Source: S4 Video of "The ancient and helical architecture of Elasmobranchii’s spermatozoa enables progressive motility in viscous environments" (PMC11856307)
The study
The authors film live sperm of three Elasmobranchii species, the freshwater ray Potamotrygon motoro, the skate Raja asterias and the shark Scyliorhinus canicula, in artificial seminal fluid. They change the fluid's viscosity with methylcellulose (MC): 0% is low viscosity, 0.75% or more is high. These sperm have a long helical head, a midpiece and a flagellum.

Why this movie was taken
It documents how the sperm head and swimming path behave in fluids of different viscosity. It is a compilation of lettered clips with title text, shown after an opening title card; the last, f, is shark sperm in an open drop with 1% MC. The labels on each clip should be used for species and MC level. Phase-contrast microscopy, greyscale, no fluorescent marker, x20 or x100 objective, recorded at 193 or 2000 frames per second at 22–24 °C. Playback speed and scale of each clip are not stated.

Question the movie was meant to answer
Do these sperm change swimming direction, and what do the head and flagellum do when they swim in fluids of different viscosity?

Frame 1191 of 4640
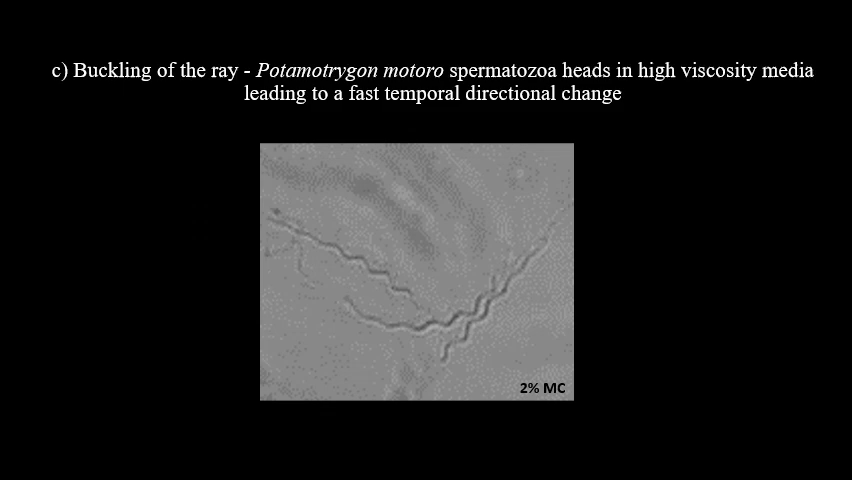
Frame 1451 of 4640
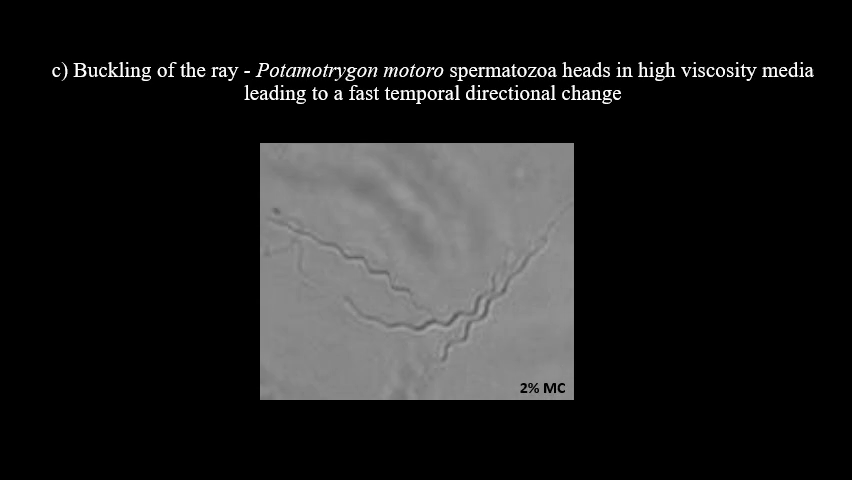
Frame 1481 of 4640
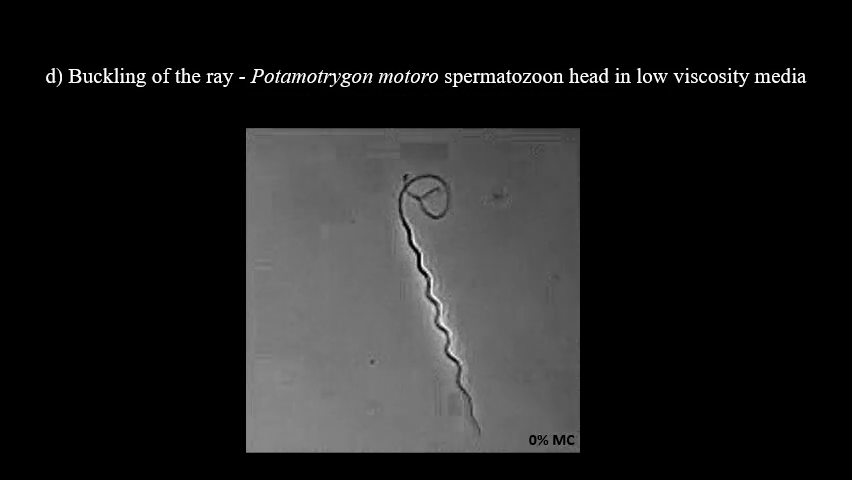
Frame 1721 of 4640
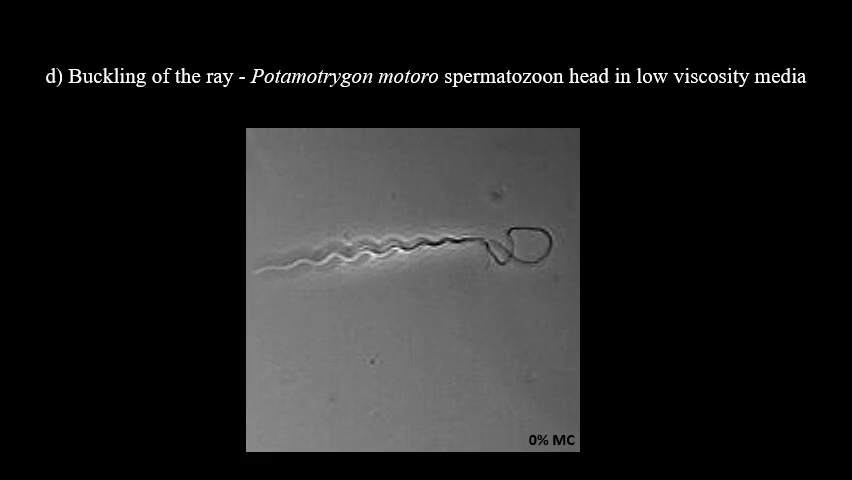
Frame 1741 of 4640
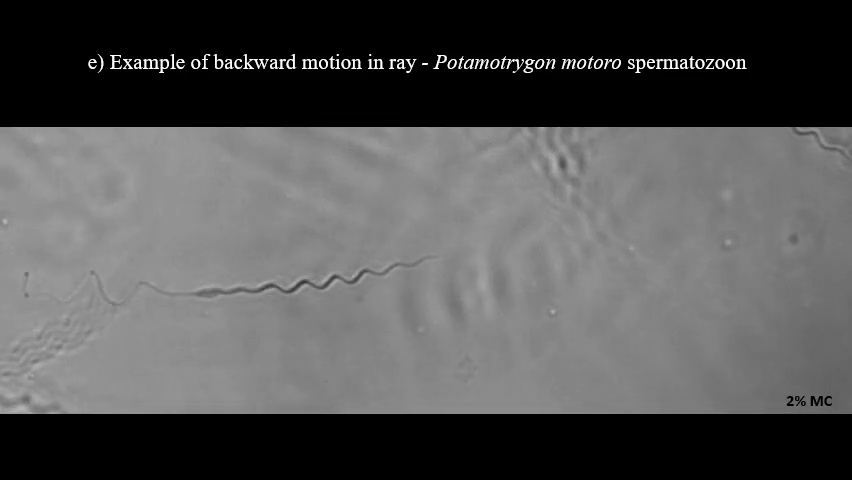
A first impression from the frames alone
Flagellum winds along the head, then the head arches and springs back. Frames show a loop at the head base and a doubled strand along the head at 1585, and again a doubled strand and basal loop at 1717 after the cell has rotated by more than a right angle. Earlier notes describe an arch closed by the flagellum like a bowstring between these. The flagellum seems to follow the head helix, which resembles the wrapped mode known in some flagellated bacteria (established knowledge). Inference: the chiral head may be a track for the flagellum, so bending in thin fluid comes from the cell's own flagellum rather than frontal drag. The doubled strand near the end of the clip raises the possibility that wrapping recurs.

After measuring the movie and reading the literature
Ray sperm tail grips and bends its head
In thin fluid one filmed ray sperm folded its tail forward along its corkscrew head to the head tip, held the head in a bow and let go, after which the head straightened; the paper already describes this as the tail entangling the head.

Three tests that the wider claim needs cannot be run: wave direction inside the wrapped strand, its handedness, and how often wrapping occurs at each viscosity. The claim kept is therefore about one event in one ray sperm. Four other cells in 0% MC did not wrap in the frames sampled.

In that cell the event is plain. The flagellum folds back at the head base, and its free tip shows as a small spur that climbs the head from frame 1521 to the head tip by 1617-1625. The head becomes two strands: two were resolved at 1-2% of positions before wrapping and 41% at 1617. The strands swap sides, with 3 to 7 open segments per frame from 1561 to 1625 and none in 1505, 1529 or 1545. The loop at the base grows. By 1673 the head is an arc closed by its own flagellum near the tip; one kept frame later the tip is free, and the head is nearly straight by 1697. The shape indicates that the flagellum holds the bent head. The tension, and the elastic recoil, are inferred.

The suggested second wrap is not supported. The flagellum is visible at the base while the far head fades out of focus, and the last frames are a freeze. My numbers do not settle it alone: the switch counter found 5 segments at 1689, and late correlations (-0.15 to 0.40) are well below the 0.96 simulated for a clean ghost.

The idea of the head as a track also stays unproven. The second strand mostly mirrored the head (correlations down to -0.69), but not at 1569 and 1577, and simulated straight or unrelated strands give the same values. The bacterial comparison is loose, because bacteria swim while wrapped and this cell bends and lets go. A ray sperm in 2% MC folds its tail over its head base without winding up it, so folding back is not limited to thin fluid.

The source paper reports the event with this clip: the tail entangled the head during backward wave propagation, the head bent, and on release it returned at once to its straight shape. It treats the head as a passive elastic rod. Figures 2, 3, 4, 5, 8 and S1 do not show it. What remains new is a description of the tip's advance in one cell. The result is real, but already reported and explained.

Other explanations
1. Halo or defocus double. For 1553-1673: about 3%; strands cross, a free tip spur and open bow are seen, and correlations of -0.69 to 0.17 are far from the simulated +0.96 of a ghost. For 1689-1721: about 80%, on the visible basal flagellum and doubled out-of-focus heads in S3d; the correlation test did not confirm it.

2. Second cell: about 1%; no second head, and the loop is continuous with the midpiece.

3. Bacteria-like wrapped swimming: about 5%; the bacteria travel while wrapped, while this cell folds and lets go, 1 of 1.

4. Head helix as a track: about 8%. Correlations were negative in 1553, 1561 and 1585-1617 but near zero or positive in 1569 and 1577 (0.17, -0.01), and simulated straight or unrelated strands give the same negative values (medians -0.59, -0.58), so the test cannot support it. Handedness is unreadable in one focal plane.

5. Local sticking or damage: about 15% as a contributor; the cell rotates and tilts, but a local attachment is not excluded.

6. Frontal viscous buckling: about 3% here; the fluid is thin and the tail closes the arc.

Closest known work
PMC11856307 (opened): nearest, same cell, event and explanation (entanglement, bend, release, straightening). Left as new: only a description of tip advance and strand crossings in 1 cell.

PMC5711944 (opened, passages): Pseudomonas putida swims with its bundle wrapped round the body; similar outline, but a rotary bacterial bundle and a sustained swimming mode.

PMC6158295 (opened, passages): Helicobacter suis bundles flip between extended and wrapped on reversal; different machinery, and a swimming mode.

PMC8532847 (not opened): catshark semen quality; wrapping not mentioned in the part of the abstract shown.

Searches in checks returned no other sperm paper describing this in title or shown abstract.

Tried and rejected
Handedness: unreadable in one focal plane. Crossing spacing as proof of groove following: ambiguous. Strand-to-head correlation: mostly negative in wrapped frames, but 1569 and 1577 near zero, and simulated straight or unrelated strands give the same values. The same test as proof of a late ghost: failed. Switch counting as a ghost test: failed at 1689. Wave direction, real-time speed and rate against viscosity: not testable.

